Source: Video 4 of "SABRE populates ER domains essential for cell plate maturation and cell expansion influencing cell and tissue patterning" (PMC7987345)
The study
The authors delete the single SABRE gene in the moss Physcomitrium patens, using CRISPR-Cas9 to insert a stop-codon cassette, and use live imaging to ask where SABRE acts and what it does in cell growth and division.

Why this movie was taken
It compares dividing cells of protonemata (the filamentous juvenile tissue) with and without SABRE. Two panels are side by side: left, labelled "wild type" (the control GFP-tubulin line); right, labelled "sabre null" (the deletion in a GFP-tubulin background). Green is GFP-tubulin, which labels microtubules, including those of the phragmoplast, the microtubule structure plant cells use to build the new cell plate between daughter cells. Magenta is chlorophyll autofluorescence, which shows the chloroplasts. Each frame is a maximum projection of a confocal Z-stack, taken every 2 min; a clock in minutes is printed at top left, from 0 to 48 min in the usable frames. Playback 5 fps. Scale bar 10 µm.

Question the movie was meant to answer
How do the microtubules look and behave during cell division in each of the two cells, and is there any difference between them?

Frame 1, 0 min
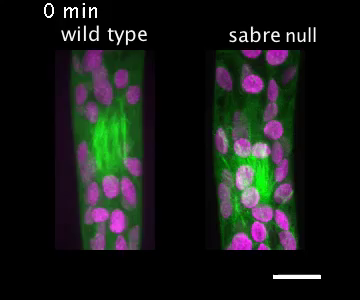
Each panel shows a protonemal cell, part of a single-file filament, dividing across its long axis. Plant cells divide by building a wall from the inside. A spindle without centrosomes separates the chromosomes, then the phragmoplast forms between the daughter nuclei. In it, two opposed sets of microtubules guide vesicles to the midzone, where they fuse into a cell plate. The array normally widens, losing microtubules at its centre and gaining them at its edge, until the plate meets the side walls. The comparison asks whether loss of SABRE alters these microtubules or only what is built among them.

Both cells already have a mitotic array, most likely a spindle: GFP-tubulin marks bundles running along the filament axis, with no clear dark midzone yet to identify a phragmoplast. Chromosomes are unlabelled, so the exact stage is a guess. The wild-type array is about 12 µm long, with separate bundles in a space largely free of chloroplasts. The sabre null array is similarly oriented, but chloroplasts lie over part of it in projection, so its apparent narrowness may not be real. Extra microtubules run obliquely beside and below it. Both cells can evidently assemble an axial array; one cell of each and possibly different stages permit no further comparison.

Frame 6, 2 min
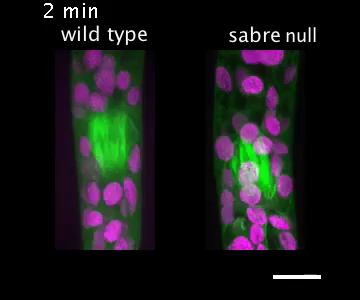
Both cells are consolidating their axial arrays, most likely as spindles maturing, since neither shows a continuous dark midzone crossing the bundles. In wild type, GFP-tubulin fills in between the formerly separate bundles, making a denser, blunt-ended barrel still about 12 µm long.

The sabre null cell changes more. Thick bundles now lie on both sides of the overlying chloroplasts, and signal showing through these makes the array 12–13 µm long and up to 10 µm wide, about as at 0 min. Its earlier narrowness was therefore mostly due to chloroplasts in the projection. Most of the oblique microtubules beside and below it are gone, and a few curved ones still splay from its lower end. Probably stray microtubules depolymerised or were drawn in, as happens when a spindle takes over from the earlier cytoplasmic array.

The surrounding cytoplasm dims in both cells while the chlorophyll signal holds steady, as expected if tubulin is moving into the spindle. Loss of SABRE evidently does not prevent bundling into a spindle-sized array. The less tidy outline may reflect stage or crowding by chloroplasts.

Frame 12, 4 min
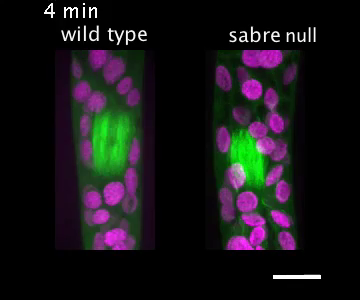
The sabre null cell has drawn its microtubules into a single compact, blunt-ended barrel, much like the wild-type array. The chloroplasts that lay over it have mostly shifted aside, exposing closely spaced parallel bundles. The array is still about 12 µm long, but its bundles now span about 7 µm rather than 9 µm, and the fibres splaying from its lower end are gone. Motors and crosslinkers probably gathered the bundles while stray microtubules depolymerised, although rotation of the array could also narrow its projection. A thin oblique microtubule persists below it.

The wild-type array changes little: its bundles are more distinct and extend over about 13 µm. Neither cell has a continuous dark midzone, so both remain most likely spindles, though without a chromosome label late anaphase cannot be excluded.

The null array's earlier untidiness was therefore largely transient, which weakens any case for a spindle defect. Its slight tilt may simply reflect the crowded chloroplasts beside it.

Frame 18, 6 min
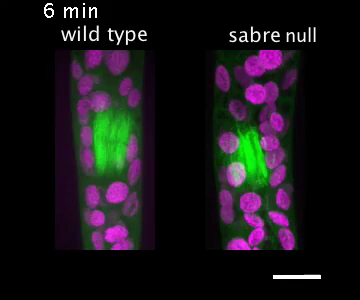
Both cells are most likely still holding their spindles. In the sabre null cell the microtubules have regrouped: the closely packed sheet of 4 min now resolves into a few thick bundles separated by lengthwise gaps. Crosslinkers and motors are probably gathering neighbouring microtubules, perhaps around kinetochore fibres, but rotation of the spindle could also expose these gaps. A few fibres splay from its upper end, and the oblique microtubule below has faded. The array remains about 12 µm long and tilted. A chloroplast covers one flank, but signal showing through it keeps the width near 8 µm, so the spindle has not narrowed.

Wild type also redistributes tubulin among its bundles, at about 13 µm long with slightly ragged ends. A faint dark band crosses part of its middle. It could be where unlabelled chromosomes sit at the metaphase plate, though it is barely above the variation among the bundles.

Splayed fibres have thus returned in the null cell, so its tidiness at 4 min was also transient; this looks like spindle turnover and is not evidence of a defect.

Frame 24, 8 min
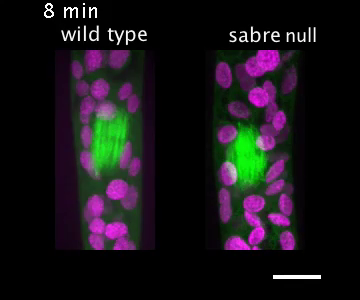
The sabre null cell has turned its few thick bundles into a dense, nearly continuous barrel and brought it closer to the filament axis, most likely while still a spindle. GFP-tubulin fills the lengthwise gaps seen at 6 min, and fainter bundles are exposed on both flanks as chloroplasts move aside. The width is a little over 8 µm and the length about 13 µm. New microtubules may have grown between the existing bundles, but a turn of the spindle could also overlap them in projection. Filling of the middle would also fit early anaphase, which cannot be told apart without labelled chromosomes.

The wild-type array changes the other way: it resolves into finer parallel bundles, narrows slightly to 7–8 µm, and now leans, with chloroplasts pressed over its upper end and one flank. Only a short, partial dark step remains at its middle. Tilt, gaps and crowding have therefore appeared in both cells, so none marks the loss of SABRE. Neither array shows a continuous dark midzone, so cell-plate building cannot yet be compared.

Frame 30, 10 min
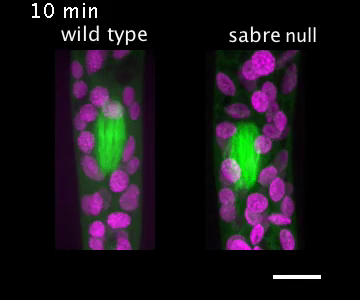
Both cells have drawn their arrays into longer, slimmer spindles with bundles converging at the ends, so the two now change shape in the same way. The wild-type array loses its ragged lower edge and tapers to a narrow pole. Its upper pole shows through the overlying chloroplast, making it 14–15 µm long, up from about 13 µm, while its width falls from about 8 to 6.5 µm. The sabre null array replaces its fringed, blunt ends with rounded ones, lengthens from about 13 to 14 µm, and narrows from more than 8 to just under 7 µm.

A matching elongation and thinning in two unrelated cells is hard to put down to rotation. It fits early anaphase, when antiparallel microtubules slide and the poles move apart. Minus-end motors and crosslinkers focusing the poles could also contribute, and without labelled chromosomes the two cannot be separated. No dark midzone crosses either array, so a phragmoplast is not yet evident. Loss of SABRE has not prevented this cell from shaping a bipolar, wild-type-like spindle at the same time.

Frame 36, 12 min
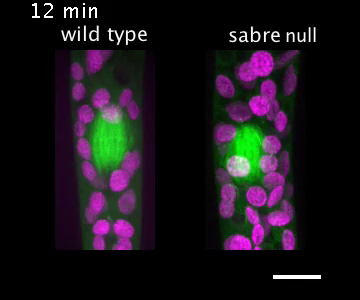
Both cells have probably passed through anaphase and are converting the spindle into an early phragmoplast. The wild-type array broadens from about 6.5 to 8 µm and shortens from 14–15 to 12–13 µm, replacing its few thick bundles with many fine, closely spaced ones that bow outward at the flanks. The sabre null array does the same: it shortens from about 14 to 12 µm, and signal showing through the chloroplasts at its flanks puts its width at nearly 9 µm, up from just under 7.

Probably the kinetochore fibres and polar microtubules are depolymerising while new microtubules nucleate between the separating chromosomes. In moss, this growth of phragmoplast microtubules depends largely on augmin, which seeds new microtubules on existing ones (PMC5371999). Tilting in depth could also shorten the projection, but the same change in both cells makes that less likely. The elongation at 10 min therefore now looks more like anaphase than pole focusing alone.

Wild type shows at most a hint of a transverse midline, and the null cell none that is clear, so cell-plate building still cannot be compared. Loss of SABRE has not visibly delayed this transition.

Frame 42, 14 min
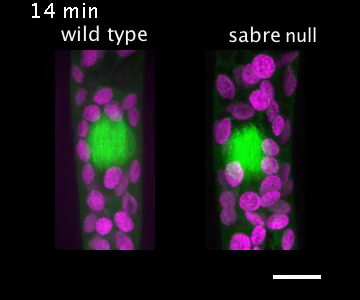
Both cells are now most likely building an early phragmoplast, and both arrays shorten along the filament axis to roughly 10–11 µm. Wild type also widens from 8 to nearly 10 µm, with fine parallel microtubules filling a squat barrel. The sabre null array does not clearly widen in this step. Chloroplasts move off one flank and expose more of it, but its full width, including the part that shows through them, stays near 9 µm.

Probably the microtubules at the poles depolymerise while new ones nucleate between the separated chromosomes. The null array's upper end becomes a ragged fringe of short microtubules bordering a dark zone, which may hold a daughter nucleus.

This strengthens the reading that both cells left anaphase around 12 min. Neither shows a clear midline. So far, loss of SABRE has not prevented or visibly delayed the transition.

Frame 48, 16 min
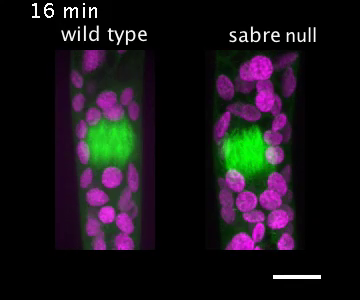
Both cells are extending their early phragmoplasts toward the side walls, most clearly in the sabre null cell. Including the part that shows through the bordering chloroplasts, its array widens from about 9 to 11 µm while staying roughly 10 µm long, becoming a squat block of short, closely packed microtubules. Microtubules are probably being nucleated at its flanks, since GFP-tubulin now fills space beside the chloroplasts that was dim before.

Wild type widens less, from nearly 10 to a little over 10 µm, and shortens slightly, its bowed flanks becoming straighter and its ends breaking into separate bundles. Both arrays now have fringed ends, so the null's ragged edge at 14 min was not specific to it. The null's dark zones beyond each end would fit re-forming daughter nuclei, which are unlabelled.

The null microtubules look wavier and less parallel, but its stronger signal may simply resolve them better. With no clear dark midline in either cell, cell-plate assembly still cannot be judged; phragmoplast formation evidently proceeds without SABRE.

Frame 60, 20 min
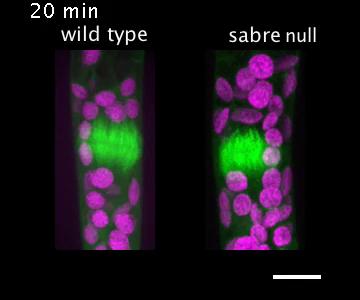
Both cells are widening their phragmoplasts at similar rates. Counting the flank that shows through chloroplasts, wild type grows from a little over 10 to about 12 µm wide, and the sabre null array from about 11 to 12 µm. Each has one edge nearer its side wall, but the other edge lies only about 1 µm further from its own wall, under chloroplasts that carry overlapping tubulin signal. The one-sided look is therefore mostly apparent. New microtubules probably nucleate at both edges while distal ends shorten, so each array is now roughly 9 µm long.

The null's short microtubules look more parallel and axial, so the waviness at 16 min was probably transient. In wild type a faint transverse midline emerges at 18 min and deepens by 20 min, perhaps where the plate is starting between the two opposed microtubule sets. The null shows none. Very little of its signal is at the brightness limit, so masking alone is an unlikely reason; tilt or overlap in projection could still hide it. Phragmoplast expansion evidently begins without SABRE.

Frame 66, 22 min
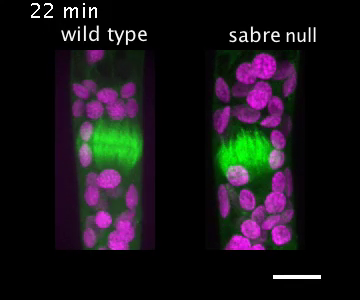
Both cells are still expanding their phragmoplasts. Including the flank visible through chloroplasts, wild type reaches about 13 µm, with its leading edge at the side wall and its trailing edge within 1 µm of the other. The sabre null array is a little narrower, just under 13 µm, in a cell roughly 2 µm wider. Its exposed part grows more, mainly because the bordering chloroplasts shift outward and uncover it. Microtubules are probably being nucleated at both edges in each cell.

Wild type shortens toward 8 µm, and its faint midline sharpens into a thin dark line across almost all of the exposed array. This probably marks the plane between the two opposed microtubule sets, where vesicles build the plate.

The null array has no midline. Its microtubules instead form coarse bundles with uneven ends and lengthwise gaps, and the leading flank sits lower than the rest. Those gaps show that dark features are resolved despite the bright signal. Poorer alignment of the two halves could blur a midzone, although tilt in depth could too. Expansion itself does not require SABRE.

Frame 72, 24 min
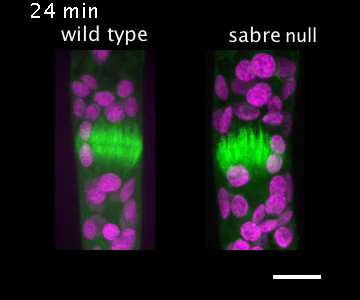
The wild-type phragmoplast has now almost spanned its cell, at about 13.5 µm of roughly 14 µm, while the sabre null array is still widening, from just under to just over 13 µm. In wild type the dark midline remains in place across nearly all of the exposed width. Its persistence supports a real midzone between the two opposed sets, where a plate is probably being assembled, although the plate itself is unlabelled. Separate bundles with narrow lengthwise gaps now show, especially on the upper side.

In the null array the upper half splits into coarser bundles of unequal length, with dark gaps running deep toward the middle. Probably some microtubules depolymerise while others are bundled or stabilised. Both chloroplasts at its trailing flank are pale with overlapping tubulin, so the array reaches past them.

Because wild type also develops gaps, bundling alone does not mark loss of SABRE. The null's rougher outline and lack of a midline persist. Tilt could still explain the missing midline, but brightness is now a poor explanation, since dark gaps of similar size are plain in the same array.

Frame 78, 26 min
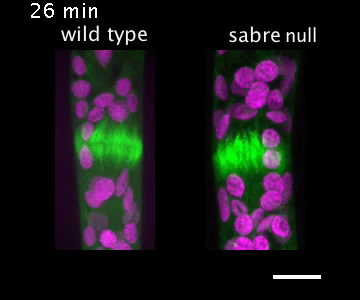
The sabre null phragmoplast widens to about 14.5 µm and now clearly shows between the trailing-flank chloroplasts and the side wall, which confirms that it extended past them. Microtubules probably nucleated at that edge, although the chloroplasts also moved inward and uncovered part of it. The longest bundles on its upper side have shortened and the deep gaps are partly filled, giving a block 7–8 µm long, still with ragged, wavy bundles and no midline. It also begins to arch: both flanks now lie 1–2 µm below the centre, where earlier the bend was less than 1 µm.

Wild type, at about 14 µm, has essentially spanned its cell. Its midline looks more mottled as bundles overlap it and the ends fray, but it remains traceable across most of the exposed width, so the midzone evidently persists. Some of its tubulin signal has been lost since 22 min, mostly from the middle, as expected if microtubules depolymerise first where the plate is oldest. The null shows no such loss. Expansion across the cell proceeds without SABRE.

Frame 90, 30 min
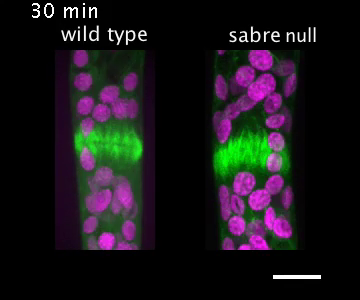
The wild-type phragmoplast fills its cell wall to wall, at about 14 µm, and is shifting its microtubules toward its edges. The middle thins into separate bundles while GFP-tubulin at the two flanks holds or rises, including between and beside the trailing-edge chloroplasts. In plants generally, microtubules disassemble where the plate has formed and assemble at the rim (PMC12804373), which fits this pattern. The array has shortened to 6–7 µm. Its dark midline weakens briefly at 28 min, then returns more strongly than before, so the midzone persisted.

The sabre null array completes its expansion at about the same time, reaching nearly 16 µm and spanning its wider cell. Its wavy bundles become finer and more parallel, with the deep gaps largely filled, so that roughness was partly transient. It still lacks a midline, keeps its arch with both flanks lower than the centre, and loses little tubulin from its middle. Poorer alignment of the two halves or a delay in clearing the centre is possible, although tilt could still hide a midline. Expansion to the walls evidently does not require SABRE.

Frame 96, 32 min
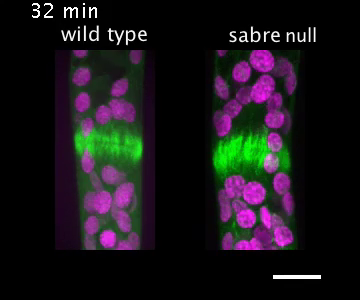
The sabre null phragmoplast rearranges in place now that it spans the cell. Its fine upper fibres thin out, but the main block stays about 7 µm long and 16 µm across, so it is not shortening. A dark lengthwise gap opens near the middle, separating two groups of coarse, slanted bundles. The filling of gaps at 30 min was therefore itself temporary. The gap could be the start of central clearing or uneven bundling, but it does not run across the array as a midline would. Beside the far wall, GFP-tubulin is more exposed as a chloroplast moves inward, so growth there is uncertain.

Wild type continues its earlier course: the array shortens to 5–6 µm in its bright part, its total tubulin signal keeps falling, tubulin is strongest at both flanks, and the dark midline persists across nearly all of the width. The null shows neither a midline nor edge enrichment, and its total signal is undiminished. This difference is becoming more persistent. Tilt could still blur a midzone, but it would not explain the retained tubulin.

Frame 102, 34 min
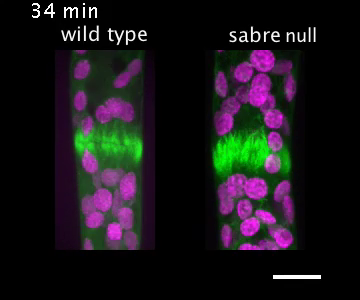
The two cells now diverge more clearly: wild type is condensing its phragmoplast around the midzone, while the sabre null cell still carries long, dense microtubules. In wild type, the bright part of the array is 5–6 µm long, with faint fringes beyond it. The dark midline stays distinct as a thin, slightly wavy line across much of the 14 µm span, and tubulin stays strong at both flanks. The whole array has lost about a third of its tubulin signal since 22 min. Distal microtubule ends are probably depolymerising as the unlabelled plate matures between the two sets.

The null array keeps its 16 µm span and all of its signal, and sends fine, partly oblique microtubules back into its upper fringe, so it lengthens slightly to a little over 7 µm. The lengthwise gap of 32 min has largely filled, so it was probably uneven bundling, not lasting central clearing. Regrowth or rearrangement of bundles could explain both changes. Still no midline is evident. Delayed disassembly or poor alignment of the two halves is possible without SABRE; tilt could hide a midzone but not the retained microtubules.

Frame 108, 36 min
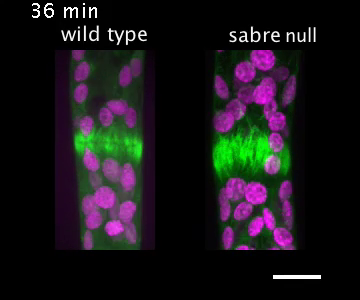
The wild-type cell is now clearing microtubules from the middle of its phragmoplast, while the sabre null cell keeps rearranging a dense one. In wild type, GFP-tubulin between the flanks thins into separate patches and the fringes beyond them fade, but both edges at the side walls stay bright. This fits depolymerisation where the unlabelled plate is maturing, with microtubules retained at the rim. The midline is still traceable among the remaining patches. Chloroplasts from the lower daughter's side also move closer to the array.

The null array still spans about 16 µm and is 7–8 µm long. Its bundles become coarser and more jagged at both ends, and thin, curved microtubules reach further into the dark zone above, perhaps toward a daughter nucleus. New gaps enter from the ends without joining across the array, so they look like rebundling and not a midline or central clearing. Slower disassembly without SABRE is becoming more plausible, but one cell of each cannot exclude ordinary variation in timing.

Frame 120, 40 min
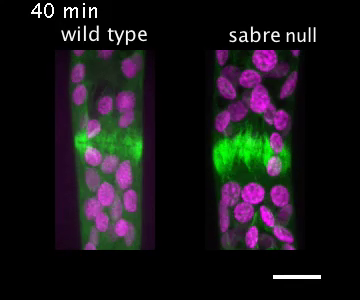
The wild-type cell is in late phragmoplast disassembly, while the sabre null cell has begun to shorten its array but keeps it dense. In wild type, the separate bright patches in the middle fade to a weak haze of fine microtubules, leaving GFP-tubulin strongest at the two side walls. The midline remains traceable, clearest near the trailing flank. Surrounding cytoplasm brightens as the array fades while the chlorophyll signal holds steady, as expected if tubulin is being released.

The null array still spans about 16 µm, but its dense part shortens to 6–7 µm. Its lower middle edge retracts, which makes the arch present since 26 min more obvious: the centre sits about 2 µm higher than the flanks. One flank is a compact bright block. Depolymerisation of distal ends probably contributes to the shortening, yet total tubulin in the array hardly falls. Microtubules reaching into the upper dark zone form a kinked bundle at 38 min and are then lost, so they were transient. With no midline and a bright centre, slower clearing without SABRE gains support.

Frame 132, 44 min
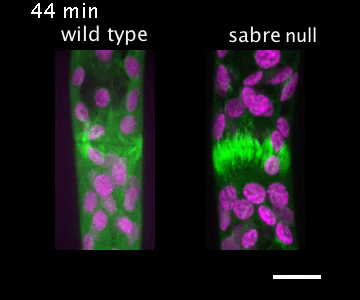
The wild-type cell has almost finished dismantling its phragmoplast, while the sabre null cell still keeps a dense one. In wild type, the haze in the middle fades first, then the flank at the far wall breaks into faint oblique microtubules, leaving a small bright remnant by the trailing-edge chloroplasts. A thin dark line crosses most of the cell, probably the new plate or wall excluding GFP-tubulin. Cytoplasmic signal rises in both daughters, most in the lower one, and fine microtubules appear on the upper daughter's side, as if freed tubulin is being reused in a new interphase array.

The null array stays about 16 µm wide and roughly 6 µm long. Its bundles even out, closing the gap beside the bright flank, then a notch opens nearer the trailing side. Thin, curved microtubules grow again into the upper dark zone. Both long edges arch together by about 2 µm, so the whole array is bent and not merely eroded from below. Its surrounding cytoplasm stays dim. Without a midline or central clearing, delayed disassembly gains further support, but its cause is not visible here.

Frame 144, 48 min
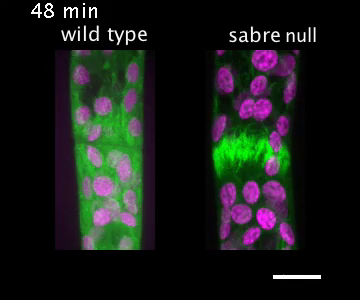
The wild-type cell has finished dismantling its phragmoplast, while the sabre null cell still maintains a dense one. In wild type, the remnant by the trailing-edge chloroplasts fades by 48 min, leaving a nearly straight dark line across the cell, most likely the new wall. GFP-tubulin brightens through both daughters while chlorophyll does not, and long microtubules run toward the wall from the upper daughter's side. Freed tubulin is probably entering interphase arrays.

The null array still spans about 16 µm and holds about as much tubulin signal as at 30 min, with dim surrounding cytoplasm, as if its tubulin remains assembled. The notch from 44 min closes, so it was not lasting clearing. Fine microtubules arc through the upper dark zone, perhaps around a daughter nucleus, and a few now extend below.

The two arrays formed and expanded in step, but wild type gained a midline from about 18–20 min and lost tubulin steadily from 22 min, while the null did neither and has stayed arched since about 26 min. Impaired plate maturation or a fault in microtubule turnover could delay disassembly, but the plate is unlabelled and this is one cell of each.

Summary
Plant cells divide by building a partition from inside: a spindle separates the chromosomes, then a phragmoplast guides vesicles to a cell plate. Both cells have axial arrays at 0 min that are probably spindles. At 10 min both are longer and slimmer, and from 12 to 16 min they shorten and broaden, consistent with leaving anaphase and building a phragmoplast. Each then widens at a similar pace. Wild type has essentially spanned its 14 µm cell by about 24–26 min, and the sabre null array its 16 µm cell by about 28–30 min.

In wild type, a dark midline appears at 18–20 min and persists. The array loses tubulin steadily from about 22 min, first from the middle and last from the edges, and is gone by 48 min. A dark line, probably the new wall, remains while GFP-tubulin brightens through both daughters, perhaps entering interphase arrays. In the sabre null cell, a dense array persists at 48 min with about the same total signal as at 30 min. It shortens modestly, arches from about 26 min, and repeatedly rebundles without lasting central clearing. Chromosomes and plate are unlabelled, so stages are inferred.

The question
The movie answers partly. It clearly shows that these two cells differ late in division: wild type has disassembled its phragmoplast by 48 min, but the sabre null cell has not. Spindle shape, the transition to a phragmoplast and expansion are broadly similar (0 to 30 min), so none visibly requires SABRE. Differences inside the array begin earlier: the null never shows the midline that wild type has from 18–20 min, and does not join the loss of tubulin that begins at about 22 min. Brightness is unlikely to hide a midline of wild-type depth, because dark gaps of similar size are resolved in the null array, but tilt or overlap in projection could. The movie cannot show whether disassembly is delayed or fails, whether the plate is defective, or whether other cells behave alike, as it follows one cell of each to 48 min.

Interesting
1. The null phragmoplast reaches the side walls without lasting central clearing. Expansion may therefore be separable from the signal for disassembly, perhaps a maturing plate. A fault in microtubule turnover is an alternative: in Arabidopsis, phragmoplasts persist too long when katanin is lost (PMC7866812), and stay as solid disks when α-Aurora activity is reduced (PMC11074315). The persistence is clear; the cause is a guess. Imaging tubulin with callose and plate-membrane markers in many cells, for longer, would test it.

2. The null array arches by nearly 2 µm from about 26 min, before it would be expected to clear, while the wild-type array is tilted but bends less and leaves a nearly straight line. A soft or poorly anchored plate could buckle, or uneven microtubule loss could bend the array. Confidence is good for the arch and low for its cause. An endoplasmic reticulum movie from the same study shows the layer at a null plate buckling, which fits the first idea. Three-dimensional plate imaging and laser cuts at its edge could distinguish these.

3. The missing midline precedes the late difference. The two opposed microtubule sets may interdigitate unevenly in the null, or meet on a wavy surface that blurs in projection. Confidence is moderate that the midline is absent from view and low that the midzone is abnormal. Imaging microtubule plus ends or the crosslinker MAP65 in single planes would test this.

